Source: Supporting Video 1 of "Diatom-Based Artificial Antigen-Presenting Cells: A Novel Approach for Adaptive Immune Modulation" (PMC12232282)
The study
The authors make artificial antigen-presenting cells from diatoms, microscopic algae with silica walls (frustules, about 5-10 µm across). The diatoms are modified with calcium hydroxide, coated with polydopamine and then coupled to anti-CD3 and anti-CD28 antibodies, which target the T cell receptor complex and a costimulatory receptor. The authors test how T cells respond to these particles.

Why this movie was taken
It belongs to the experiments on Jurkat cells (a human T cell line, used as a proof-of-concept model) incubated with the antibody-coated diatoms. It is a time-lapse by light microscopy, a single greyscale panel without fluorescent markers. Jurkat cells and diatoms share the field; the paper describes Jurkat cells as round. No labels, clock or scale bar are seen in the first and last frames, and the frame interval and total duration are not stated. The supporting file list says only "T cell"; the main text says Jurkat.

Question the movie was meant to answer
How do Jurkat cells and antibody-coated diatoms behave towards each other over time when kept together?

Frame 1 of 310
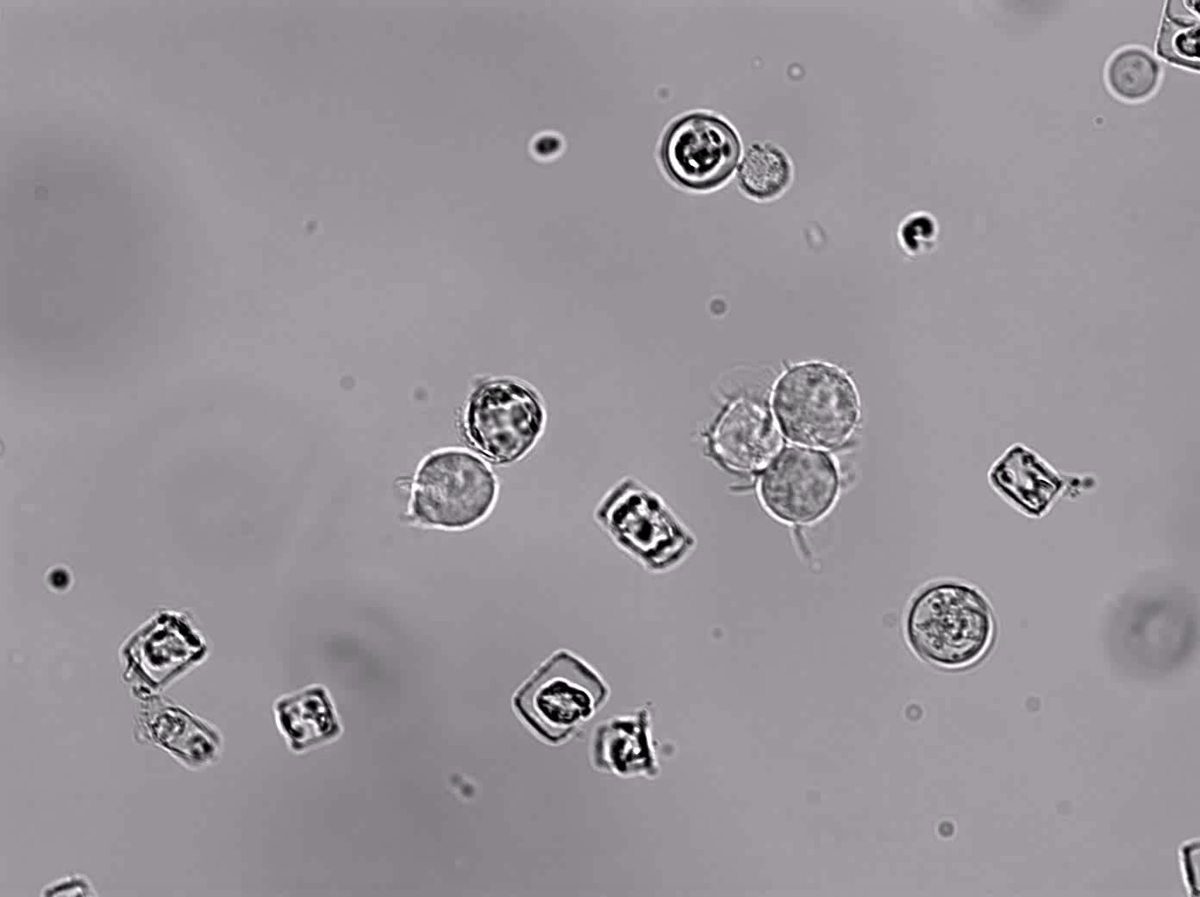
Jurkat T cells share the medium with diatoms acting as artificial antigen-presenting cells. Each silica frustule should carry anti-CD3, which crosslinks the T cell receptor complex, and anti-CD28, which supplies costimulation. On flat surfaces coated with anti-CD3, Jurkat cells spread and build an F-actin ring at the contact (PMC8343233), so the movie probes whether cells find, hold and reshape against these rigid particles.

The diatoms still contain dense, dark material inside their walls. Most lie on their sides as boxes, and the round, dark-filled ones are probably the same cylinders seen end-on. The likely Jurkat cells are paler, finely granular spheres, several bearing thin protrusions, which suggests an active actin cortex and a membrane exploring its surroundings. One round, granular body standing alone is harder to assign.

At the start, encounters are few. One Jurkat cell abuts a dark, round body, probably a diatom, with a narrow contact and its visible protrusions on the side facing away. It has therefore not visibly spread over this partner, and touching alone cannot separate antibody binding from chance settling. Two smaller round bodies, well below the size of these Jurkat cells, touch other diatoms and may be shrunken cells or fragments. Three larger cells adhere to one another rather than to a diatom, while most box-shaped diatoms have no T cell attached.

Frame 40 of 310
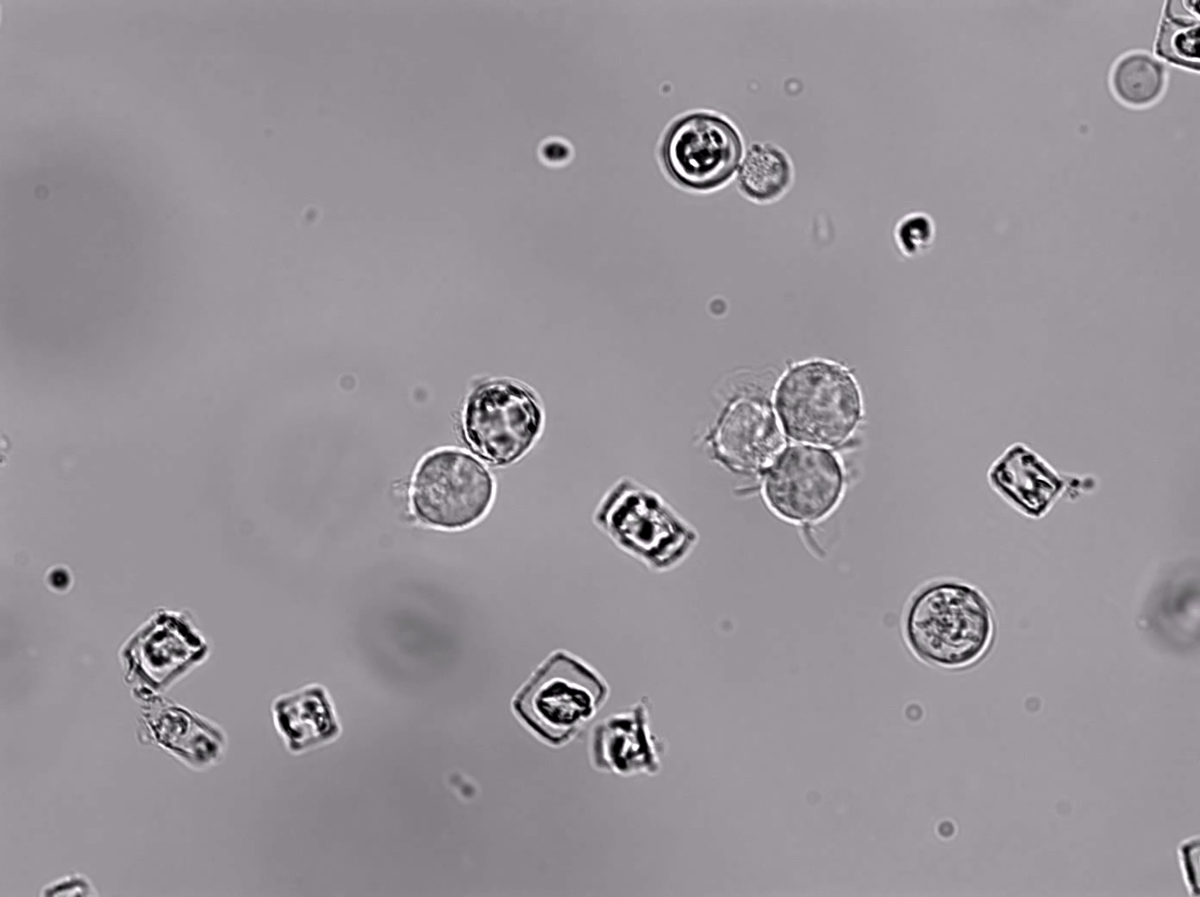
The Jurkat cell keeps its hold on its dark, round partner, but it has not begun to spread over it. The pair stays joined while out-of-focus bodies drift at another depth, so the contact resists at least this gentle flow. That fits anti-CD3 and anti-CD28 binding if the partner is a coated diatom, though nonspecific stickiness of the polydopamine coat or simple resting on the same surface would look the same. The cell remains spherical and its contact narrow, with its protrusions still on the far side, so no actin-driven flattening at the contact is visible yet.

One blurred body is drifting toward the pair rather than past it: it starts more than two cell diameters away and closes in by over half a diameter. It could supply a second encounter.

The three clustered Jurkat cells also stay together, shifting only slightly as a group. The long protrusion of the lower cell changes its angle and bend, which could be active cortex or a flexible process moved by the medium.

Nearly all the box-shaped diatoms keep their positions, and no new T cell–diatom contact forms. Without directed cell migration, new encounters probably depend on drift and settling.

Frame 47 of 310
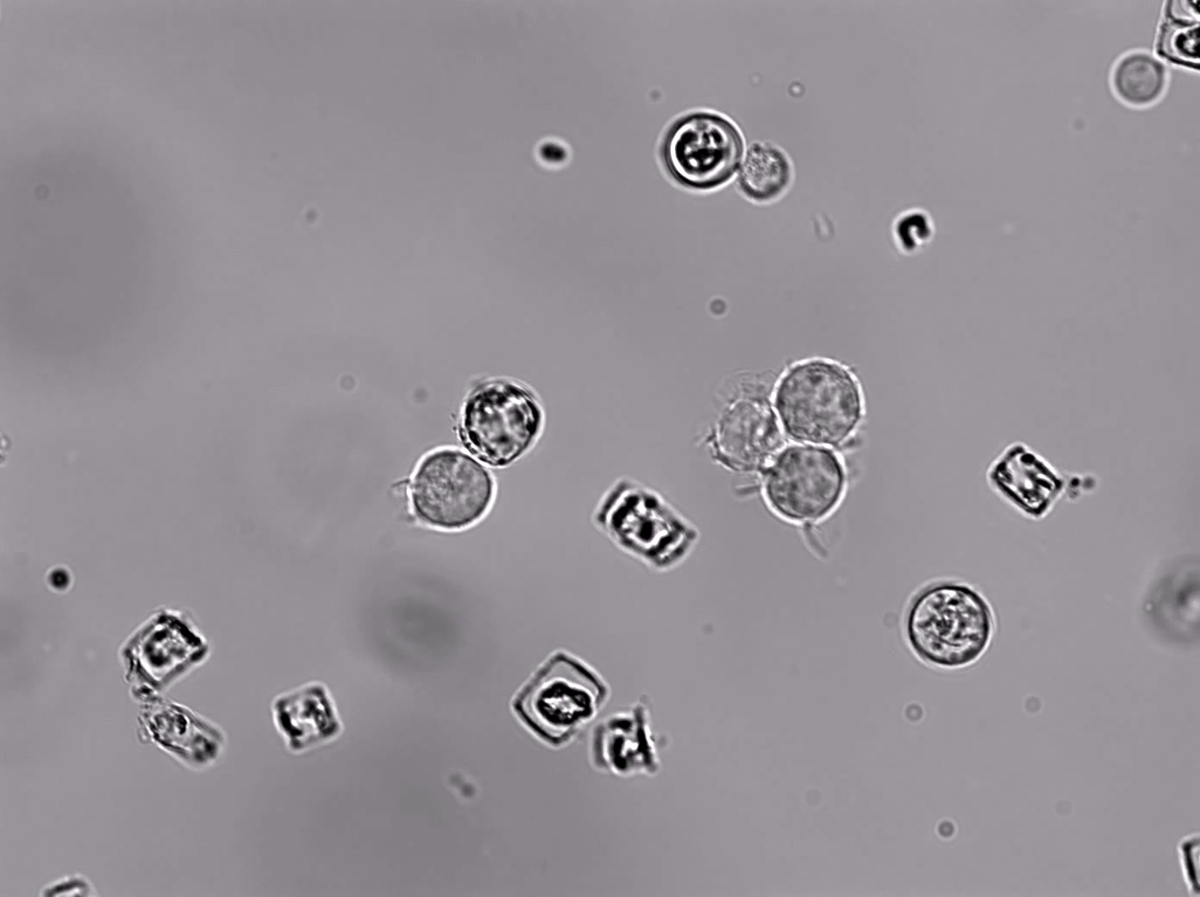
The Jurkat cell and its dark, round partner stay joined, but the cell shows no clear response at the contact. It remains spherical, the junction stays narrow, and its protrusions stay on the far side. Several faint prongs there resolve into one darker line, but settled frustules all over the field blur slightly at the same time, so a shift of the focal plane explains this better than actin remodelling. The three clustered Jurkat cells hold together just as firmly. Small loose bodies nearby shift and turn slightly, probably by Brownian motion or weak flow, so the larger cells and frustules are either settled or attached. Over so few frames, persistence alone cannot tell receptor binding from resting in place.

The partner's identity is not secure. Its margin carries a fine fringe of threads or beads, and it could be a diatom with attached material, a T cell lying over or around a diatom, or a damaged cell. The small change in its dark interior follows the focus shift and is no sign of rocking. If it is not a bare frustule, this contact says little about antibody-driven spreading on silica.

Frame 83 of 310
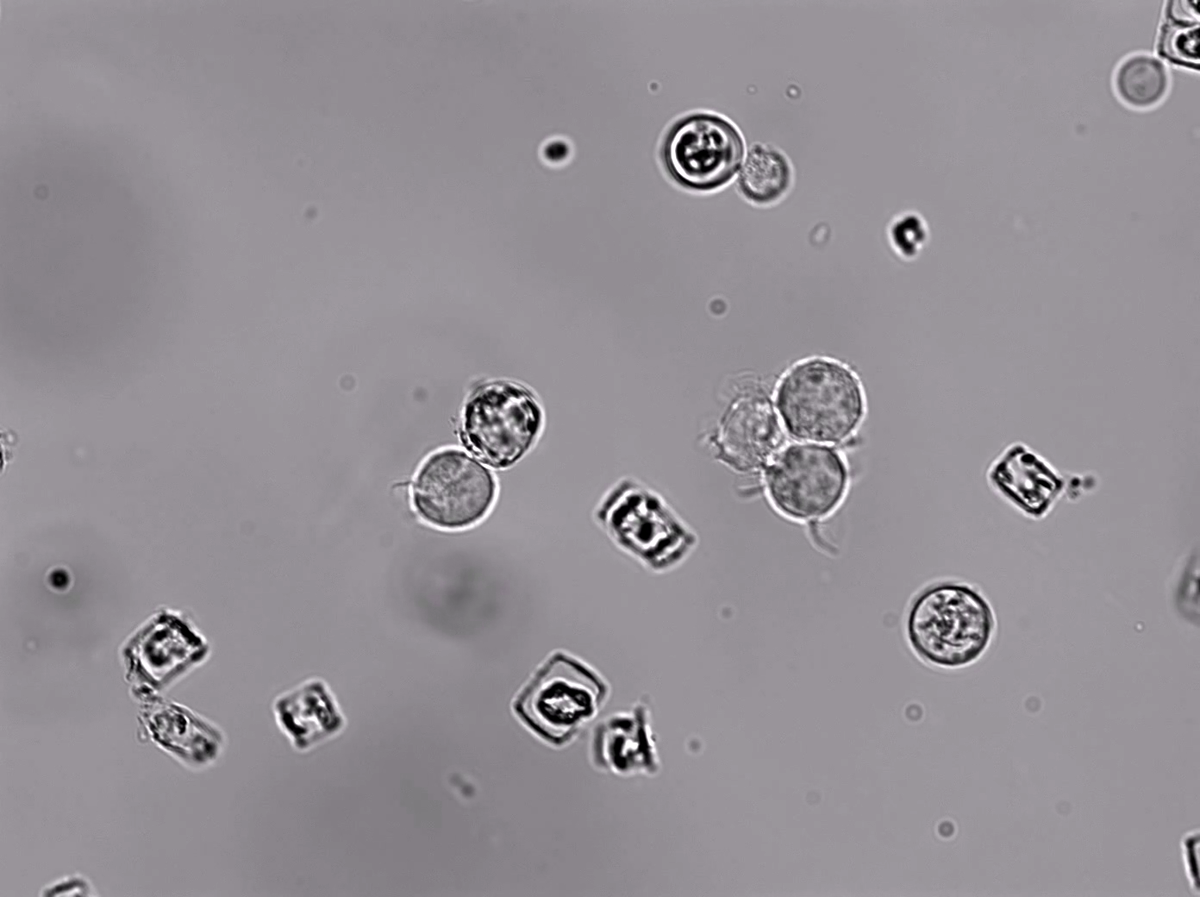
The contacts hold, but the Jurkat cells show no new sign of activation-like remodelling. The cell beside the dark, fringed partner remains spherical with a narrow junction and a fine protrusion still pointing away, so it neither spreads over its partner nor pulls it closer. Out-of-focus bodies keep drifting while the pair and the three-cell cluster barely shift, which continues to favour settling or adhesion without identifying antibody binding as the cause. One of those bodies is still approaching the pair and is now about one and a half cell diameters from the Jurkat cell, centre to centre.

The lower clustered cell's long protrusion stays attached at its base while its outer part bends further. Its actin core could be remodelling, but weak flow would bend a flexible process in the same way. The paler member of the cluster keeps its irregular, fringed margin, perhaps from ruffling or membrane damage.

The two smaller round bodies also keep their places against their diatoms. They remain well below Jurkat size, so their persistence need not reflect T cell receptor binding.

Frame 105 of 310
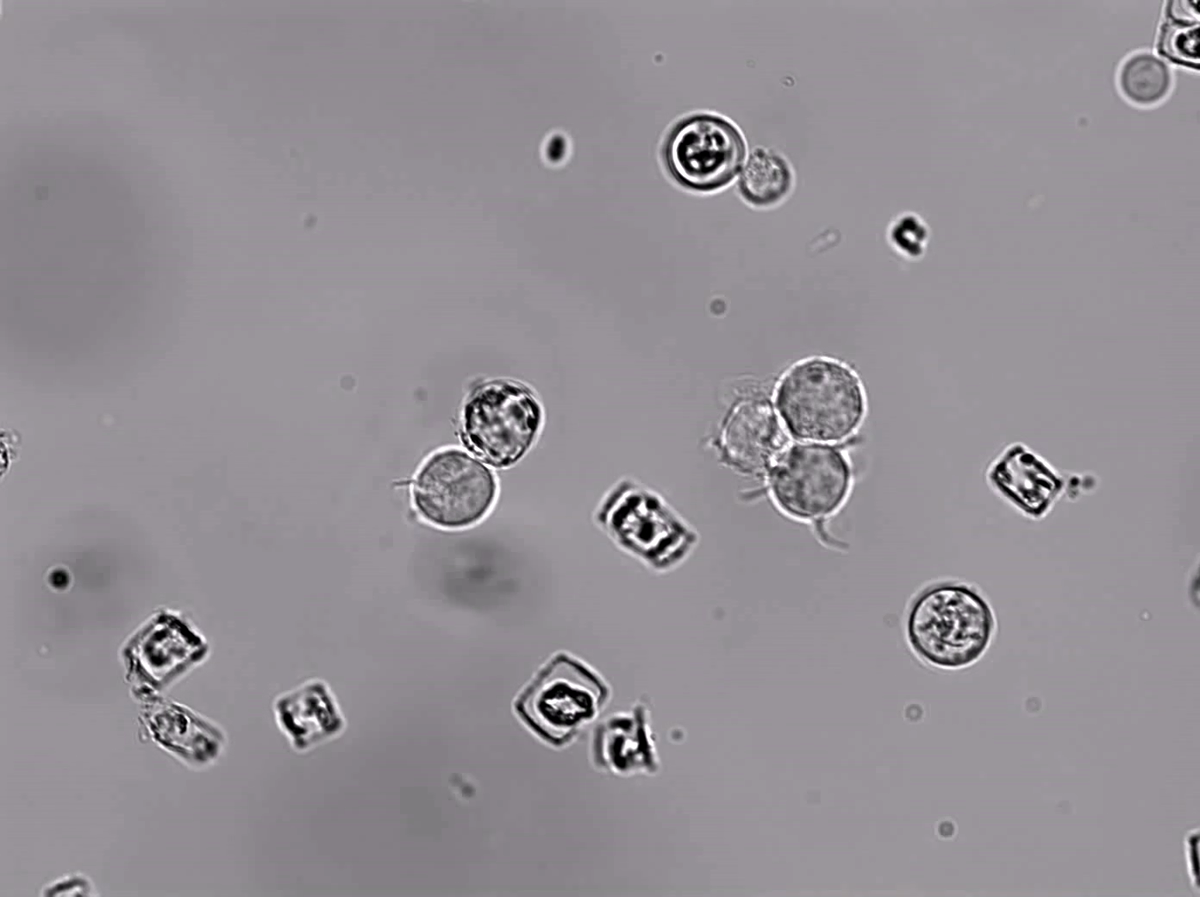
The Jurkat cells keep their contacts without building broader ones. The cell beside the fringed partner stays round with an equally narrow junction, and its fine protrusion still points away. If T cell receptor signalling has begun there, it has not produced visible spreading, though calcium or phosphorylation signals would be invisible without a reporter.

The three-cell cluster is turning as a unit rather than loosening. The upper cell stays almost put while the lower and paler cells swing slightly round it, as expected if flow nudges a coherent group resting at one point. The lower cell's long protrusion swings outward and curls more toward its tip, and a little of that swing comes from the cell turning beneath it. The out-of-focus body below the pair drifts in much the same sideways direction, which tips my reading of the extra curl toward medium flow bending a flexible process, although active actin remodelling is not excluded.

Small free bodies turn in place, as Brownian motion would allow, and no Jurkat cell visibly crawls toward a frustule. The isolated diatoms therefore gain no T cell partners, and encounter remains the limiting step here, although that drifting body continues to close on the paired cell.

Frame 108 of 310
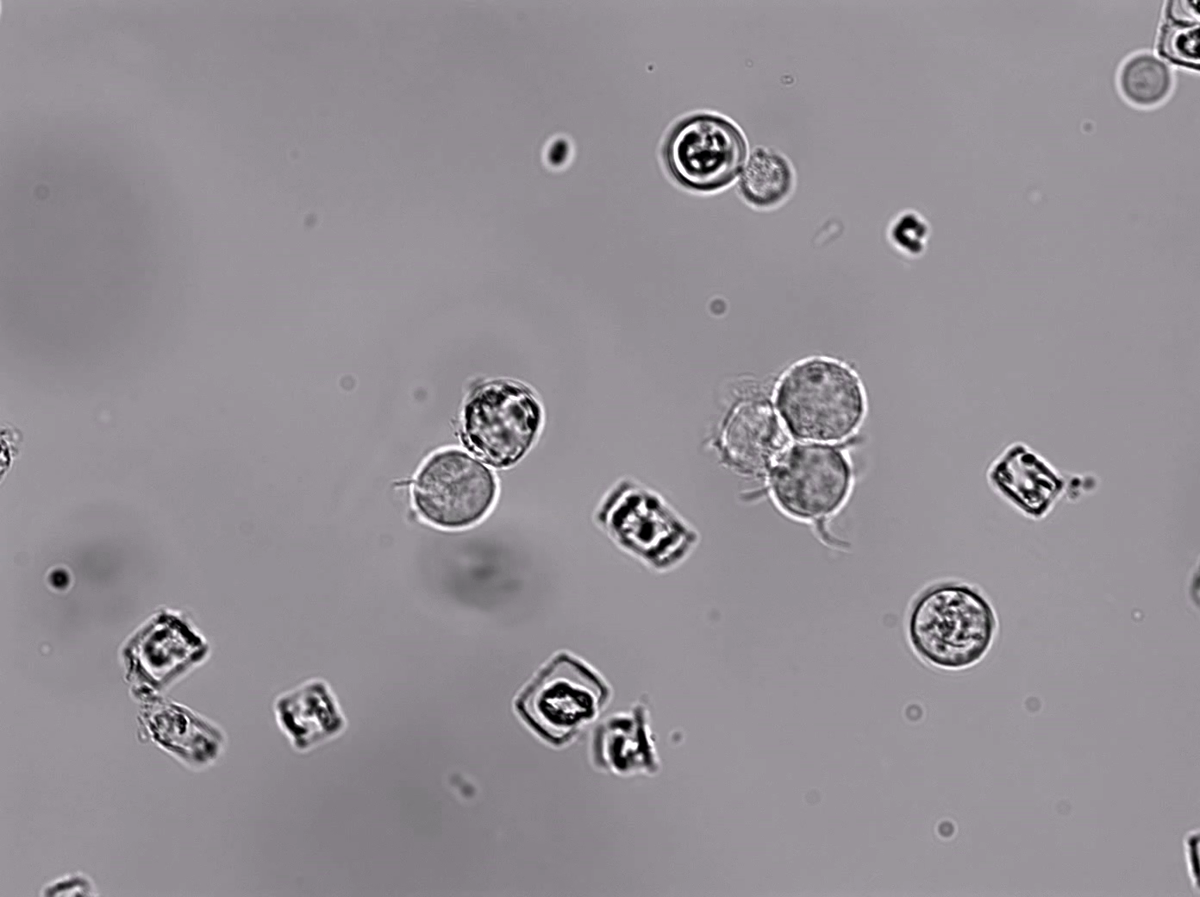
The Jurkat cells did not visibly change over these three frames. The cell beside the fringed partner keeps its round shape and narrow junction, and the three-cell cluster holds its arrangement. The lower cell's long protrusion keeps the curl it had already acquired, so its bending is slow or intermittent on this timescale.

Meanwhile a small, pale rod-like body above the cluster turns and shifts slightly between frames, as Brownian motion in still-fluid medium would allow. The contrast suggests that the cells and frustules are settled or attached, though large bodies also diffuse far less, so their stillness is weak evidence for antibody binding.

The fine protrusion on the paired cell appears to continue a short way across the cell body, so it probably arises from the upper or lower surface rather than exactly at the rim. It shows no net extension or retraction here.

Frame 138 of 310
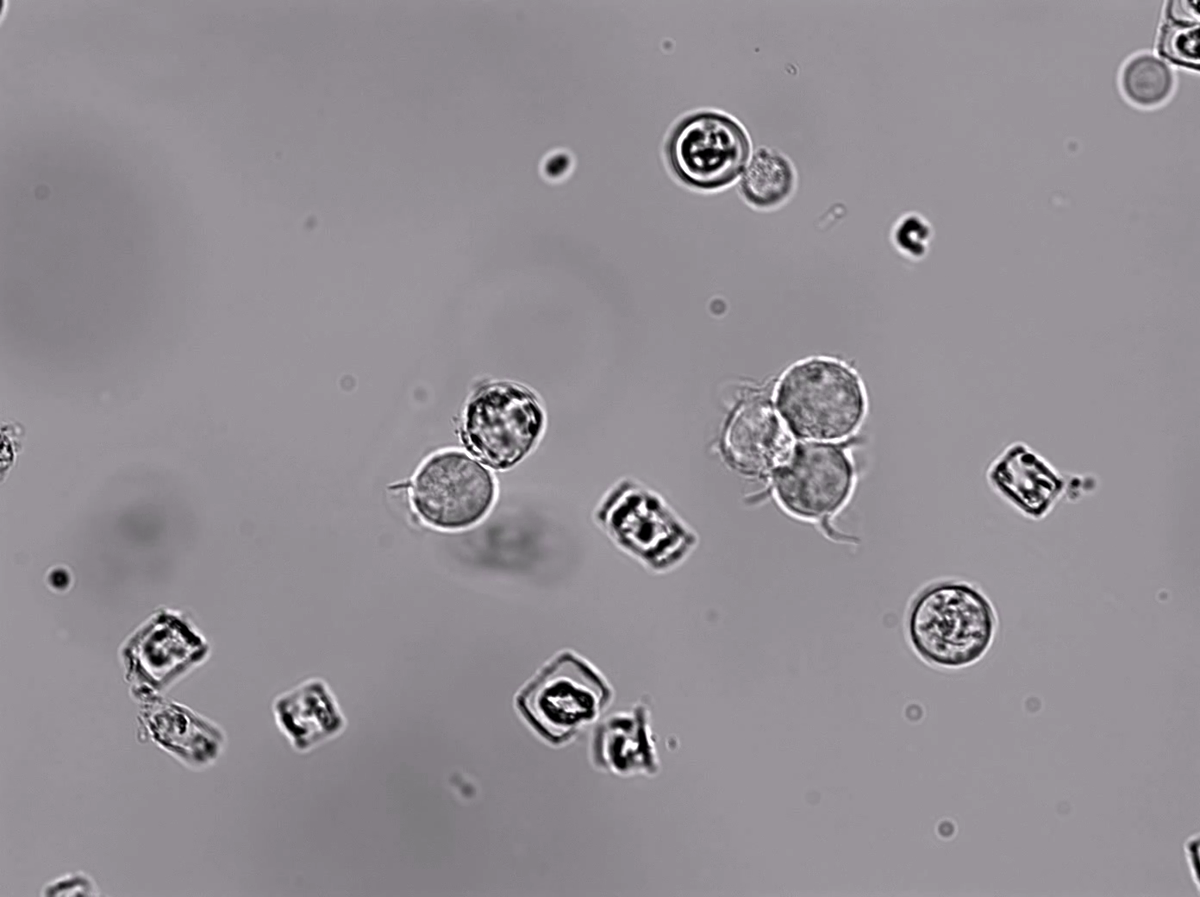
The Jurkat cells hold their existing contacts but still build no broader interface with a diatom. The cell beside the fringed partner remains spherical and its junction stays narrow, so the frames give no sign of the actin-driven spreading seen in T cells on other anti-CD3 surfaces. Its fine protrusion, on the opposite side, darkens and reaches slightly farther out.

The approaching blurred body has now come alongside this cell, overlapping its margin in projection and gaining faint internal detail. It still lies at another depth, so the overlap is not evidence of touching.

The three-cell cluster keeps turning slowly as a group, the paler and lower cells swinging round the upper one, which barely moves. The paler cell's outline looks rounder, though hair-like processes persist on its free side; rotation would explain this as well as slow cortical rearrangement would.

The base of the lower cell's long protrusion travels round the rim as that cell turns, so part of the outward and upward swing is rotation. The process also bends more than this turning accounts for, and two out-of-focus bodies drift the same way, which favours flow without excluding active actin remodelling. No isolated diatom gains a T cell.

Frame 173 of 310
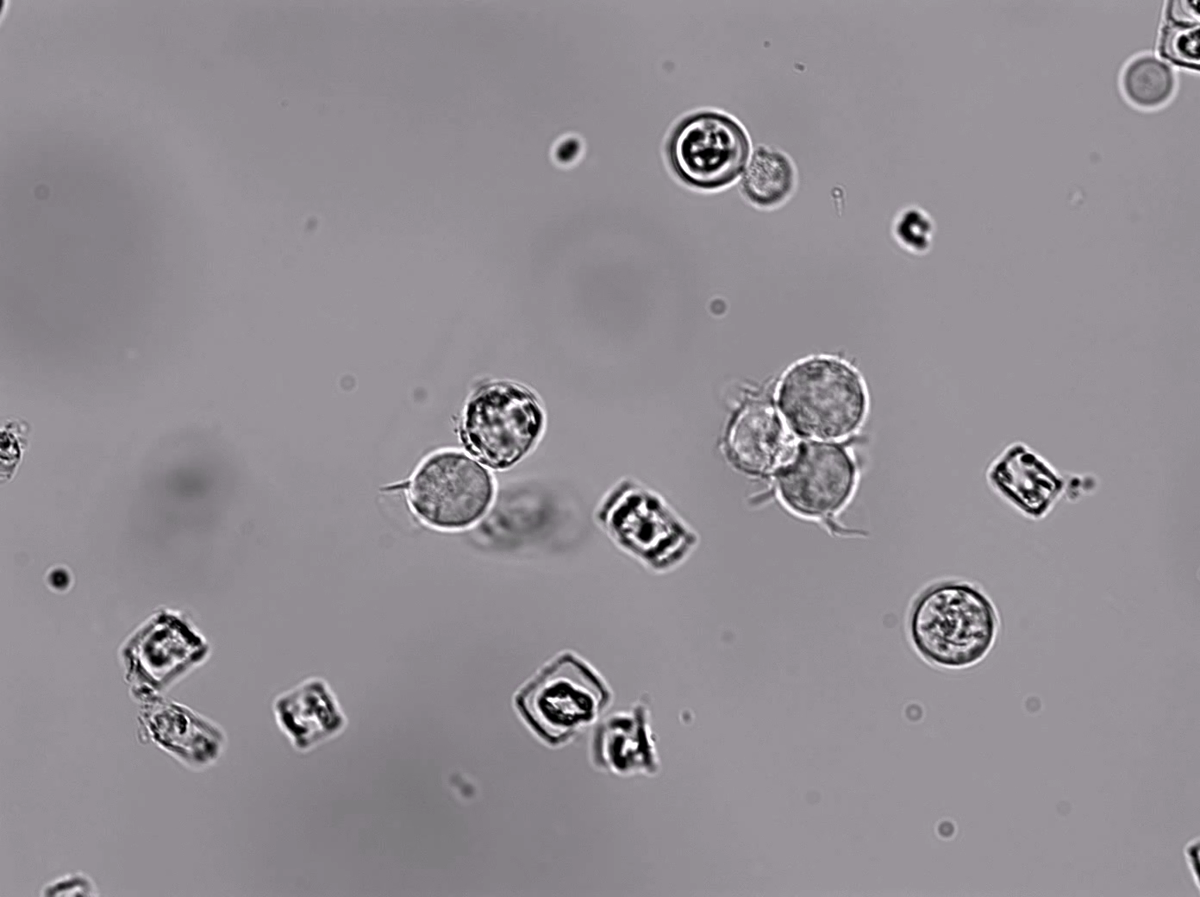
The Jurkat cells keep their contacts while their thin processes slowly change position, so the visible activity remains away from any diatom interface. The paired cell stays spherical with a narrow junction, but its protrusion reaches steadily farther outward, by about a tenth of the cell's diameter, and a faint loop beside it becomes easier to see. The cell body hardly moves and focus is steady, so the gain is not the whole cell shifting. Actin-driven extension is possible, as is a small roll of the cell bringing a membrane process into view.

In the cluster, the lower cell's long protrusion loses some of its curl and extends outward along the drift, again favouring passive bending over regulated growth.

The blurred body beside the pair gains internal detail while its sideways travel slows, so it is probably approaching the focal plane by settling. It could supply a new encounter, but no attachment is visible yet.

